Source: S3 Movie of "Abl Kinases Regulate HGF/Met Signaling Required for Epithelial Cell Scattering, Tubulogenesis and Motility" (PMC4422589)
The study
The authors use MDCK canine kidney epithelial cells and other cells to ask whether the Abl family tyrosine kinases (Abl and Arg) act in signalling from the Met receptor, whose ligand is hepatocyte growth factor (HGF), and in the cell behaviours that HGF triggers.

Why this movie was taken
It is the vehicle (DMSO) control for a matching movie with the Abl inhibitor GNF2. MDCK Tet-Off cells expressing a RhoA FRET biosensor were plated sparsely, serum-starved overnight and given 50 ng/ml HGF in DMSO-containing medium for 3 hours. Single panel: the FRET/CFP ratio in pseudo-colour, reporting RhoA activity; cell-free background is masked to black. No colour key is given; warmer colours presumably mean a higher ratio. The methods give one image every 45 s, with three baseline images before HGF; 241 frames fit about 3 h, but whether the baseline images are included is not stated. No clock or scale bar is visible.

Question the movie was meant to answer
How do RhoA activity, its location in the cells, and the cells' shape and movement behave over time with HGF and no Abl inhibitor?

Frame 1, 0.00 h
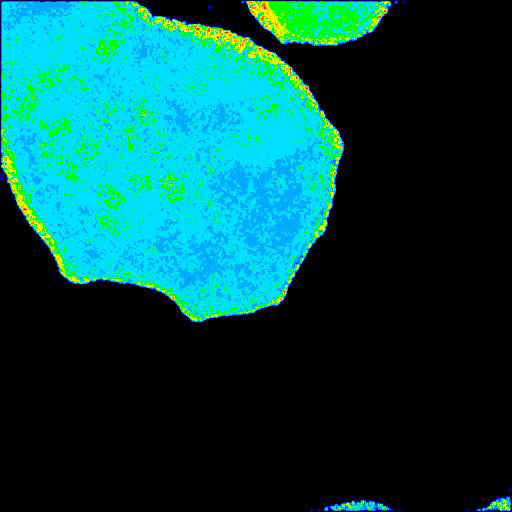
The system is a small, sparsely plated group of MDCK epithelial cells carrying a sensor for RhoA, a GTPase that works as a switch on the cortex. GTP-bound RhoA drives ROCK and formins, which build actin bundles and activate myosin II, so it sets how hard the cell edge pulls and also contributes to protrusion. HGF binds the Met receptor, which in MDCK islands is known to trigger spreading, loosening of cell-cell junctions and scattering over hours. The study asks whether Abl and Arg relay part of that signal to RhoA; here, with DMSO only, they are left uninhibited.

At the start the cells look quiescent, as expected after overnight starvation. The large body is an island of probably 20 or more cells: no junctions show, but its interior holds faint, evenly spaced, similar-sized round patches of slightly higher ratio that are most likely nuclei. Its edges are smooth, without obvious lamellipodia, and the concave margin strung between two corners suggests a contractile actin cable anchored by adhesions. RhoA activity seems low across the interior and higher in a narrow rim, broadest along the free edge facing the neighbour and along the opposite flank. The neighbour has a higher overall ratio. Thin edges can inflate ratios, so the rim is a provisional baseline. Whether this frame precedes HGF is uncertain.

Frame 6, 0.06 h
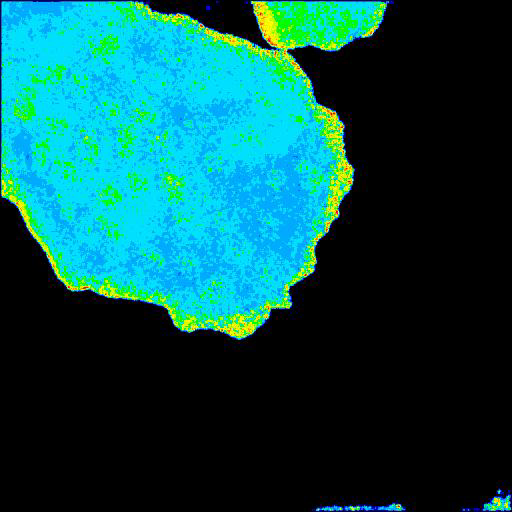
The island has begun to push out lamellipodia within about four minutes, as expected for an early Met response, in which receptor signalling typically drives Rac and Arp2/3 actin assembly. The timing is not proof, because any included baseline images would fall within this interval and protrusion is already under way by 0.03 h. The concave margin advances and flattens, so any cable there has been overridden. Scalloped lobes grow from the adjoining lower edge and the flank below the neighbour, while a corner between them stays put, probably pinned by adhesions.

RhoA activity appears to rise where the edge advances: the high-ratio band broadens into the new lobes but narrows along the margin facing the neighbour, which hardly advances. This fits RhoA acting in protrusion, as seen in other migrating cells, rather than only in contraction, although thin lamellipodia could inflate the ratio. The interior stays low, arguing against cell-wide RhoA activation. The neighbour also extends, closing the gap until the edges nearly touch.

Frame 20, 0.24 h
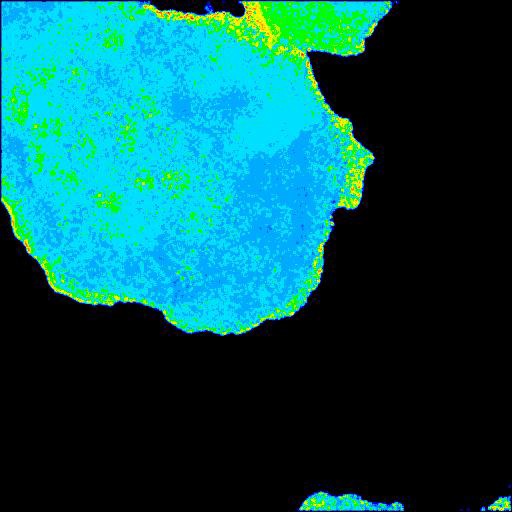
Protrusion is becoming selective: the island stops spreading as many small lobes and concentrates on fewer fronts. The flank lobe below the neighbour keeps advancing and sharpens into a stepped lamellipodium, while the edge just beneath it stalls or slightly retracts. The lower lobe stops gaining ground, and the formerly fixed corner beside it is smoothed over as the adjoining edge fills out.

RhoA activity largely follows this split, staying high and broad in the advancing lobe but shrinking to a thin rim along the stalled lower edge. That links it to protrusion, though a lamellipodium that thickens or withdraws would also lose ratio. The ratio also drops abruptly in every large cell area at 0.12 h, which is probably optical. The neighbour recovers by about 0.15 h but much of the island stays lower, so part of the edge's fall may share that cause; the lower lobe, however, begins to fade just before the drop and goes on fading after it.

The island margin facing the neighbour, which earlier hardly moved, now advances, and the two cell edges join by about 0.08 h along a widening contact. The high-ratio strip there began as the neighbour's own edge, so it may reflect overlapping lamellipodia or early contact signalling; a junction cannot be inferred. Scattering has not begun.

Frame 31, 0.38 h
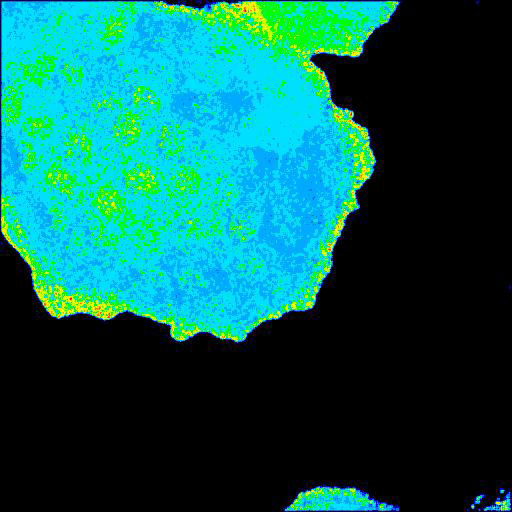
The island is recruiting new leading edges as an earlier one slows. The lower flank opposite the neighbour, a thin rim at 0.24 h, swells by 0.26 h and pushes out a broad lamellipodium, fastest until about 0.30-0.33 h. The RhoA ratio rises with it, filling the lobe rather than just its margin, so RhoA activation and edge advance start together within the time resolution; the ratio stays high as growth slows. The lobe below the neighbour gains little distance but spreads sideways: the stalled edge beneath it now advances, and a late bulge forms above. The bottom edge resumes in small points. Protrusion thus relocates around the perimeter, probably through local Met-driven actin assembly.

The island's central cells also begin to gain ratio. Part of this is recovery from the drop at 0.12 h, but by about 0.3 h the centre exceeds its starting level while the cell bodies next to the margin do not. The rise is strongest over the rounded patches, which now read as nuclei, each hardly moving; the cytoplasm around them rises less. A nuclear ratio is hard to read as cortical RhoA, so thickness or sensor distribution must be considered. The neighbour stays in contact and the gap beside it is closing: spreading, not scattering.

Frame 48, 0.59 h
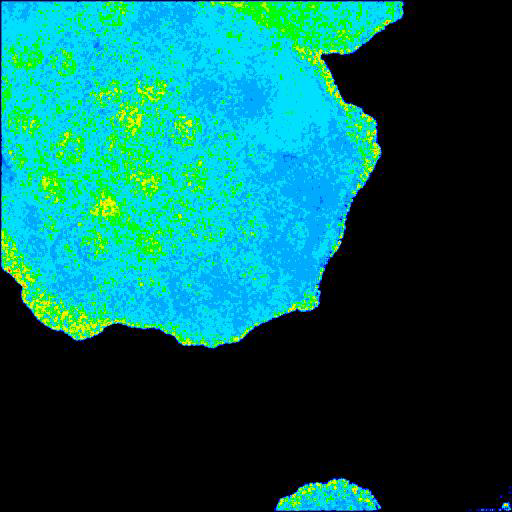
The island is now polarising its advance toward the flank opposite the neighbour. The lamellipodium recruited there keeps moving outward, and the stretch above it advances steadily as its high-RhoA band widens. The lower part of the neighbour-side flank barely moves, and its high-ratio rim has largely faded; the lobe above it gains only a little ground. This again couples RhoA activity to advance, although a thickening edge could also lower the ratio. The bottom edge pushes out small points that partly withdraw, suggesting poorly stabilised protrusions.

The rise in the island's centre continues. The nuclei stand out more sharply, and the cytoplasm between them is filling in more slowly, while the marginal cell bodies keep their low ratio. Several nuclei now drift slowly apart toward the nearest margins, so cell centres are being carried outward as cells spread and probably pull on one another.

The strip at the neighbour contact weakens while the two remain joined, consistent with RhoA activity falling after contact or with changing overlap. A separate cell below draws in one tip while extending toward the island. The island is still spreading as a cohesive sheet.

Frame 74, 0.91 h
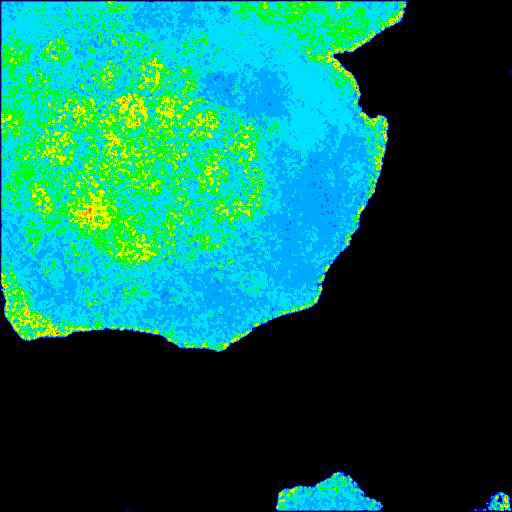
RhoA activity keeps building in the island's centre, where the rise that began at about 0.25-0.3 h now spreads from the nuclei into the cytoplasm. The cytoplasm between central nuclei catches up with them in many cells, making a high-ratio core with a fairly sharp outer limit, probably a cell border, inside a low-ratio belt of marginal cells. The neighbour shows no such rise and the marginal cells if anything fall, so general sensor drift is unlikely. Probably RhoA-driven contractility is growing in the central cell bodies, though changing cell thickness or sensor level could contribute. The nuclei still drift slowly outward.

At the neighbour-side flank, the lobe widens along the edge, and the formerly stalled stretch beneath it advances behind only a thin rim. The flank above it advances too, so edge advance does not require a broad high-RhoA band. On the opposite flank the high-RhoA lamellipodium advances away from the neighbour while its old tip withdraws slightly, leaving a smoother, probably tensioned margin with a narrow rim. The island remains joined to its neighbour and has not scattered.

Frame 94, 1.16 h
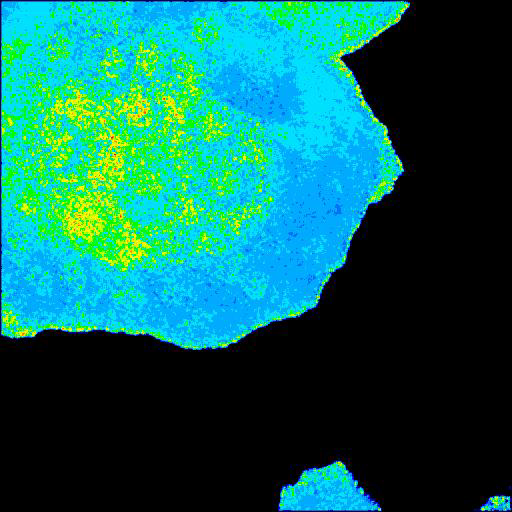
The island is now focusing its neighbour-side advance into one leading point. The notch above the lobe fills by 0.95 h and the lobe rounds out. A narrow protrusion then bursts from it between 1.00 and 1.04 h, sharpens by 1.07 h and later gains little length but broadens at its base. The RhoA ratio climbs together with the burst, peaks as the tip finishes its fastest advance, and declines as it widens. RhoA is therefore active in the fresh protrusion, as in other migrating cells, but nothing shows it switching on beforehand; a newly made, thin tip could also raise the ratio and a thickening one lower it. The margin below hardly moves, while the stretch above straightens, probably under tension.

The core gains ratio and the cytoplasm between its nuclei largely fills in, while the neighbour's ratio falls slightly, again arguing against a global upward drift. The island's margin as a whole has dimmed well below its early peak. On the opposite flank, the lobe spreads out of the field, so its shrinking high-RhoA area cannot be read as inactivation. The cell below extends toward the island, which remains joined to its neighbour.

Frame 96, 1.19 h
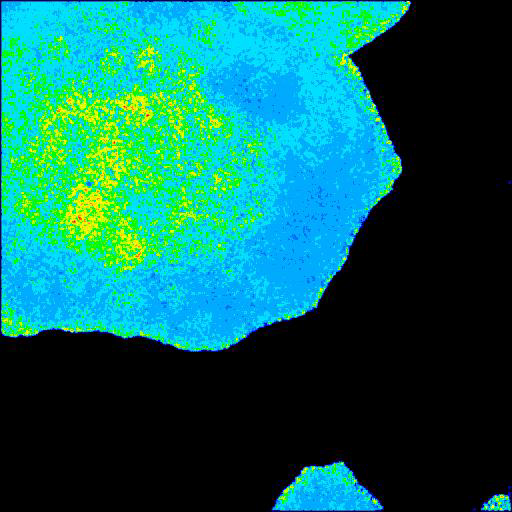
The island's leading point has stopped advancing and is blunting: over about 90 seconds its tip rounds off without gaining length, and the step beneath it softens. The RhoA ratio in the tip also falls slightly, which continues the pattern of high activity as the protrusion emerged and lower activity as it settles. Actin assembly is probably slowing there, although a thickening tip could lower the ratio too. The margin between the tip and the neighbour fills out slightly and straightens, with its thin high-ratio rim kept, and the two cells stay joined.

The broad, smooth edge rims and blurred core at 1.18 h appear in every cell at once and largely reverse by 1.19 h, so they probably reflect a brief loss of focus rather than a RhoA pulse. Some of the lasting smoothing may share that cause. The core keeps its high ratio; its patch-to-patch differences are within the flicker. No cell has separated.

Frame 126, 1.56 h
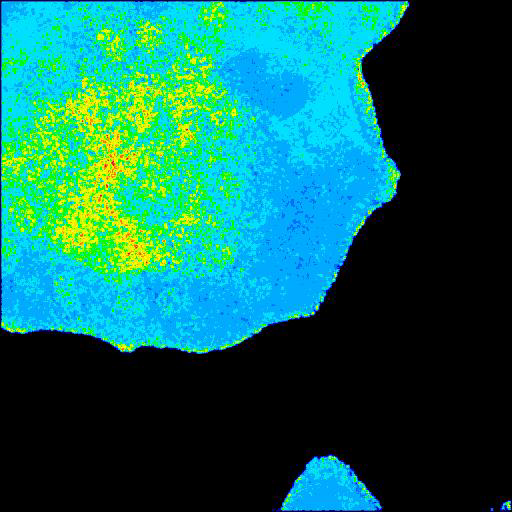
The island has largely stopped spreading outward, and RhoA activity keeps shifting toward its centre. The core strengthens mostly in the cytoplasm, which now matches or exceeds the ratio over many nuclei so that the separate patches merge, while the neighbour and the cell below do not rise, so a global sensor drift remains unlikely. This fits growing RhoA-ROCK contractility in the central cell bodies, though rounding, thickness or sensor level there could contribute. Several nuclei still drift outward.

The leading point's blunting at 1.19 h was only a pause: it sharpens and creeps forward until about 1.31-1.38 h, then draws back, for no net gain. The margin above it retreats into a shallow concave arc as the notch at the neighbour fills, probably because tension now spans the joined cells. The high-ratio band near that notch persists, so RhoA may serve contraction as well as protrusion here.

Along the bottom edge, small RhoA-high points form and partly withdraw. The cell below narrows as its blunt front becomes a single rounded tip that advances slightly. The island has not scattered.

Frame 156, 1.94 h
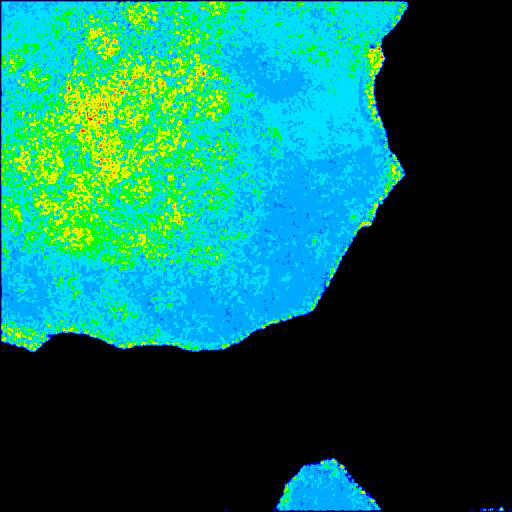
The island makes new local protrusions, but its overall spreading stays almost halted: its visible area grows by only about 1%. The leading point resharpens by 1.62 h, with a high RhoA ratio filling its tip, then holds almost the same reach. The concave margin above it moves outward again as the notch by the neighbour fills, and a RhoA-high bulge appears there by about 1.80 h and grows to 1.94 h. Retreat under tension was therefore temporary, with actin assembly probably now outpacing the inward pull.

Two other sites switch on: a small spur below the leading point by 1.88 h, and a point on the bottom edge that emerges at about 1.71 h, lengthens to 1.80 h, then broadens into a lobe. The ratio in that lobe rises while it lengthens and stays high once growth stops, so RhoA accompanies and outlasts the advance rather than preceding it; thin edges could exaggerate it.

The core is no longer clearly intensifying. Its lower patch fades and the strongest activity lies farther up. The nuclei move much less than this shift, so the activity is probably redistributing among cells rather than being carried by them, although thickness could contribute. The island remains cohesive; the cell below widens on one side without advancing its tip.

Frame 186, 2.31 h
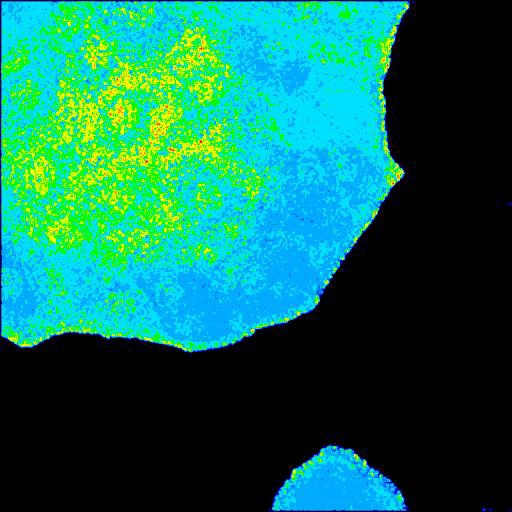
The cell below the island has become the most active spreader. After widening without advancing by 1.94 h, it now pushes its front toward the island and broadens its base, enlarging its visible area by more than half and turning a tapered tip into a rounded lamellipodium. A speckled band of higher RhoA ratio thickens along its edge while its interior stays low, consistent with RhoA activity in protrusion, though thin lamella could exaggerate it.

The island mostly remodels rather than expands. The margin above the leading point keeps advancing, absorbing the RhoA-high bulge and almost filling the notch beside the neighbour. The leading point holds its reach, and the spur beneath it merges into a straighter edge. Along the bottom, the points farther from the neighbour partly withdraw as the RhoA-rich corner patch thins, so those protrusions were probably poorly anchored.

The island's interior has changed direction. Several nuclei that had spread outward now drift away from the neighbour side, toward the opposite flank. The core's strongest activity meanwhile shifts toward the neighbour side, against that drift, so moving cell bodies do not explain it; activity is probably being redistributed among cells. Nothing has separated.

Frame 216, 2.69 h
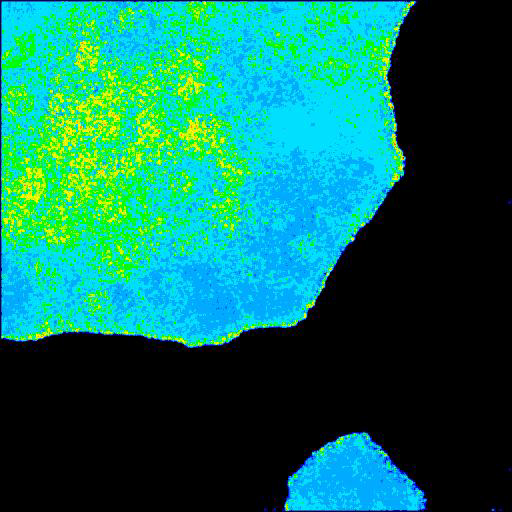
The cell below the island is now repositioning as it spreads: its front extends toward the island and to one side, while the opposite base draws in. A small lobe swells on the advancing flank around 2.44-2.50 h and merges into a broader edge. This looks like early front-rear polarisation, with its speckled RhoA rim thinning where a broad band stood at 2.31 h; a thickening lamella could also lower the ratio.

The island keeps remodelling its margin. A small RhoA-high step appears on the bottom edge at 2.38 h, seems to travel sideways away from the neighbour, and joins the existing lobe by 2.50 h, probably as a lateral wave of actin assembly. The nearby corner shifts the same way as the flank above it draws in slightly. The margin above the leading point advances until the point blunts into it, without gaining reach.

Most central nuclei go on drifting away from the neighbour side, the direction the corner also takes, so the island's interior is flowing that way while its outline stays nearly fixed. The core remains RhoA-high but is clearly declining by 2.69 h: its high-ratio area has shrunk by about a quarter, and the strongest activity no longer leans toward the neighbour. No cell has scattered.

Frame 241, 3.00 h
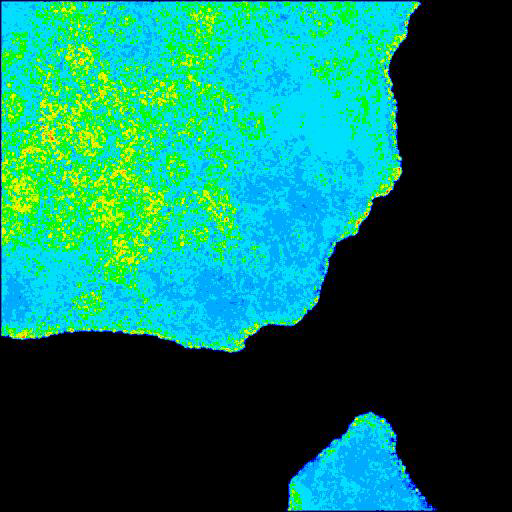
The island's neighbour-side flank is breaking up into small lobes. Below the leading point, the straight margin becomes stepped by 2.79-2.85 h, then forms RhoA-high lobes separated by notches, and the lower flank draws inward by about a third of a nuclear width. Protrusion and local contraction probably alternate along this edge. Beside the neighbour contact, a small RhoA-high bulge also advances.

On the bottom edge, the neighbour-side slope of the lobe pushes out briefly at about 2.74 h with a burst of RhoA activity, draws back by 2.79 h, and pushes out again from 2.95 to 3.00 h. Its ratio rises with each advance and stays modestly raised between them, so RhoA activity accompanies the pulses without clearly preceding them; the residual band could also reflect contraction or thin edge.

The cell below narrows its front into a rounded protrusion from about 2.85 h. RhoA activity rises at its tip as its flanks become concave, focusing the broad front of 2.69 h.

The core holds at a level below its earlier peak: its lower part strengthens again while its upper part weakens further, so activity is redistributed after a real decline. The island's edge ratio has partly recovered. After three hours the cells have remodelled and spread, but no cell has visibly scattered.

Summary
RhoA, a cortical GTPase switch, controls myosin contractility through ROCK and also contributes to protrusion. HGF acts through Met, and Abl kinases are left uninhibited here. At 0.00 h the MDCK island, probably 20 or more cells judging by its nuclei, has smooth edges, a thin RhoA-high rim and a mostly low interior. By 0.06 h it pushes out lobes and its edge ratio is near its peak. It joins its neighbour by about 0.08 h, and protrusion moves around the perimeter until about 0.6 h. Edge activity then dims until about 1.25 h and partly recovers by 3.00 h. From about 0.25-0.3 h the central cells gain RhoA ratio, first over their nuclei and then in the cytoplasm. This core is strong by 1.16 h, peaks at about 1.5-2.3 h while shifting between cells, and then declines modestly. Nuclei move outward until about 1.6 h, then drift away from the neighbour side. Visible spreading is nearly complete by about 1.5 h; afterwards the margin remodels. The cell below extends toward the island, pauses at about 1.4-1.9 h and then resumes. The joined cells never separate.

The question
The movie answers this partly. With HGF and no Abl inhibitor, RhoA activity is dynamic and local: it is raised in many advancing lobes (0.06-0.38 h; leading point, 1.00-1.07 h) and often falls as they settle. On average the ratio rises with edge advance or about one frame after it, so it marks fresh protrusions rather than predicting them. In fibrosarcoma cells, by contrast, RhoA rises before protrusion onset and before retraction (PMC8942371). Some edges advance behind only a thin rim (0.91 h). Activity later builds in the central cells, while the marginal cells and neighbour stay flat or fall. The cells spread, join and remodel without scattering. The other HGF movie without inhibitor also spreads strongly and gains central ratio throughout; the matched GNF2 movie spreads little, shows no central rise and loses edge ratio. That is consistent with Abl helping HGF to activate RhoA, but it is one cropped group per condition. HGF causation remains open because the baseline frames are unidentified and there is no HGF-free control. Thin edges and cell thickness limit the readout.

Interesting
1. The central cells gain ratio from about 15-20 minutes, after the edges respond and as they later dim. This could be a second signalling phase that builds contractility. I am confident of the rise but unsure of its cause, since it appears first over nuclei, where cortical RhoA is not expected, and thickness or sensor level could contribute. A RhoA-binding-dead sensor, myosin light chain phosphorylation staining and ROCK inhibition would test it.

2. Nuclei first drift apart by about a nuclear width, then most flow together away from the neighbour side while the outline hardly changes. The island may stretch internally and then begin collective movement. I am fairly sure of the motion but not of its driver. In larger MDCK islands HGF makes cell paths straighter and lowers tension between cells (PMC5379206). Nuclear and junction markers with traction imaging would settle this.

3. The cell below extends toward the island for most of the movie, while a RhoA-high strip at the neighbour contact fades between about 0.4 and 1.1 h. Cells may attract one another and lower RhoA on contact, opposing early scattering. Confidence is low, with one example of each. Many cell pairs, labelled E-cadherin and medium flow to disrupt gradients would test this.

